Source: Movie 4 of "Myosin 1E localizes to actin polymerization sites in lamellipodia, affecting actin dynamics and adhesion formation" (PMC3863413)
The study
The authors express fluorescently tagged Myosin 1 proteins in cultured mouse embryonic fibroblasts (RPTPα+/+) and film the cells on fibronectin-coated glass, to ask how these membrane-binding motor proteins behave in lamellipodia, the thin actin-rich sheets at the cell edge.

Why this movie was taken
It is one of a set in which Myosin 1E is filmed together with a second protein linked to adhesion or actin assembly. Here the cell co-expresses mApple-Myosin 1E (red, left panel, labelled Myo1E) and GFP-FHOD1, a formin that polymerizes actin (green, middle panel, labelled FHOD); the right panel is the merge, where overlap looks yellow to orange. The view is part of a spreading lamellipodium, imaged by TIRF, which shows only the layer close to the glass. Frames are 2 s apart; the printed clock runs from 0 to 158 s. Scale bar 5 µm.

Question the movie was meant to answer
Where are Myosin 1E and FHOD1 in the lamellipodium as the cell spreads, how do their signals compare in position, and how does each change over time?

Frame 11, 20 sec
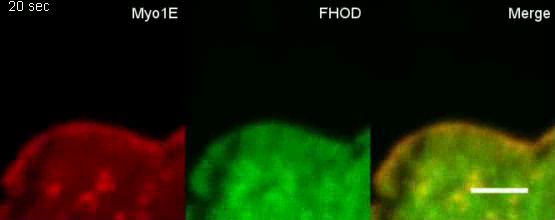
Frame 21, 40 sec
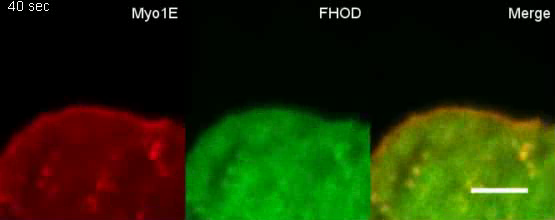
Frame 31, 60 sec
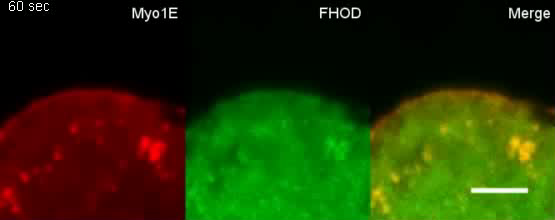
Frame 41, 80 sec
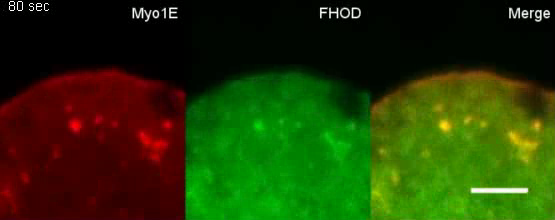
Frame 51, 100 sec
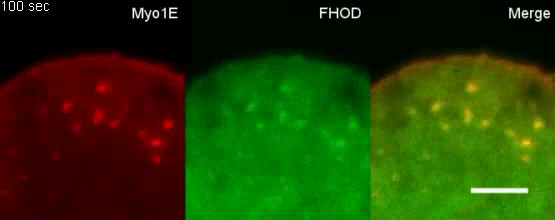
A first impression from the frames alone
Foci later form on ground where the sheet had been dark in TIRF, as if landing seeds them. Frames: the flank strip is dark at 12-22 s, and by 40-48 s paired Myosin 1E/FHOD1 spots sit on or beside its former track. Near the notch a pocket dark in both signals at about 66-104 s refills; a diffuse Myosin 1E patch occupies about the same place at 112-126 s and becomes a compact focus with FHOD1 by 134-140 s. Inference: late contact of an arched sheet with fibronectin may start integrin clustering and recruit the pair. The alternative is that foci form at a set delay behind the edge wherever they are, and the overlap is chance. Only two clear cases.

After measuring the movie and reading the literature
Spots also form where the sheet lands late
In one spreading cell, two patches of the thin edge that were dark near the glass filled in and showed Myosin 1E/FHOD1 spots seconds later, but 19 of the 26 counted spots began on ground that had never been dark, after a similar delay behind the edge, so it cannot be told whether landing seeds spots.

What is missing comes first: nothing in this movie measures the height of the sheet or integrin, so landing itself, and any causal role for it, cannot be tested here. What can be tested is whether foci prefer ground that had been dark, and that test is inconclusive.

The sequence the reader described is real in 2 of 2 patches of this one cell. The cell's edge first touches the TIRF layer as an island of Myosin 1E and FHOD1 ahead of the flank, then the tip bridges to it and leaves a strip dark in both colours. Later the former notch advances with a bright rim and a dark pocket behind, which refills. Five foci then start on strip ground and two on pocket ground, 12-28 s after refilling. In the pocket, the compact focus arises beside the diffuse patch rather than clearly from it.

Seven of 26 foci began on once-dark ground against about 3.7 expected at matched edge distance, p about 0.05. Moving the whole set along the edge gave p=0.026 at the same threshold, but looser darkness or stronger FHOD1 contrast removed the excess. None is corrected for multiple testing and most births come from one strip. The delay after the edge passed was not detectably different, 36 s for 7 foci and 44 s for 19, with an interval of -16 to +22 s. The test would miss a twofold preference most of the time.

Landing is not required in general: 19 of 26 foci arose where no darkness was recorded, and CARMIL and paxillin cells form spots without visible pockets. The integrin movie has one weak candidate for the same sequence, not tested against chance. My own alternative, that foci follow the old outline, was not supported: 5 of 13 against 3.6, p=0.27.

I favour a broad delay behind the edge wherever the sheet is near the glass, about 60%, over seeding by contact, about 20%.

The paper reports the spots, their fibronectin dependence and likely integrin origin; its kymograph, the still from this movie, the Discussion and the TIRF methods say nothing of landing. The nearest result I opened is Case and Waterman, where alphaV integrin rose about 14 s after close contact in ventral waves and the authors inferred that integrins pull the membrane down. What remains new is small: the pair appearing on late-filling ground behind a bridging rim. Reflection imaging with Myosin 1E and integrin, over many such patches, would decide.

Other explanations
1) Late contact promotes foci locally (the reader's reading). For: order is dark, refill, focus in 2 of 2 patches; borderline excess; weak candidate in the beta3 movie. Against: result depends on threshold, 19 of 26 foci elsewhere, no detected delay difference. Needed but impossible here: sheet height (reflection or membrane dye) and integrin in the same cell. About 20%; a 2-3-fold bias cannot be excluded. 2) Outline shape traps unlanded sheet and also favours adhesion. I tested whether early foci lie on the frame-4 outline: 5 of 13 within 8 px against 3.62 expected, p=0.27, so my earlier suggestion is not supported. About 7%. 3) Dark areas are thin, protein-poor or briefly uncovered rather than lifted: compatible with a bright rim and two dark channels, cannot be tested without epifluorescence or reflection of this cell. About 10%. 4) Compression or display artefact: unlikely for the main sequence, seen over many frames in both channels; does blur the diffuse-patch detail. About 3%.

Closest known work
PMC3206032 (Case and Waterman 2011; passages opened): nearest. Reflection plus TIRF of ventral waves: alphaV integrin half-maximum 13.7±16.4 s after close contact, F-actin 48±30 s before it. Same: contact coupled in time to integrin and actin. Differs: propagating waves, U2OS cells for the reflection data, no Myosin 1E or FHOD1, and the authors infer integrins bring the membrane down. Left as new here: only a Myosin 1E/FHOD1 focus appearing on late-filling ground behind a bridging lamellipodial rim, without proof of landing. PMC2535565 (passages opened): nascent adhesions arise in the lamellipodium of spreading cells and halt flow; it cites Rinnerthaler, Geiger and Small 1988 on ruffles and contact formation, not opened. PMC4728310 (abstract only): beta3 integrin and Src/FAK puncta in lamellipodia. PMC3863413: source, opened.

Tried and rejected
The first spot tracker mixed the moving edge with foci; replaced by stationary tracks at least 13 px behind the edge with green contrast. About fifteen threshold and null combinations were run without correction, so p near 0.05 is weak. Former-outline idea tested and not supported. Outline checks showed the sister-movie dark-ground scores to be unreliable. Red bleaching was corrected by interior median; a 1 px panel offset was corrected. The paper says two-channel TIRF was aligned with beads.

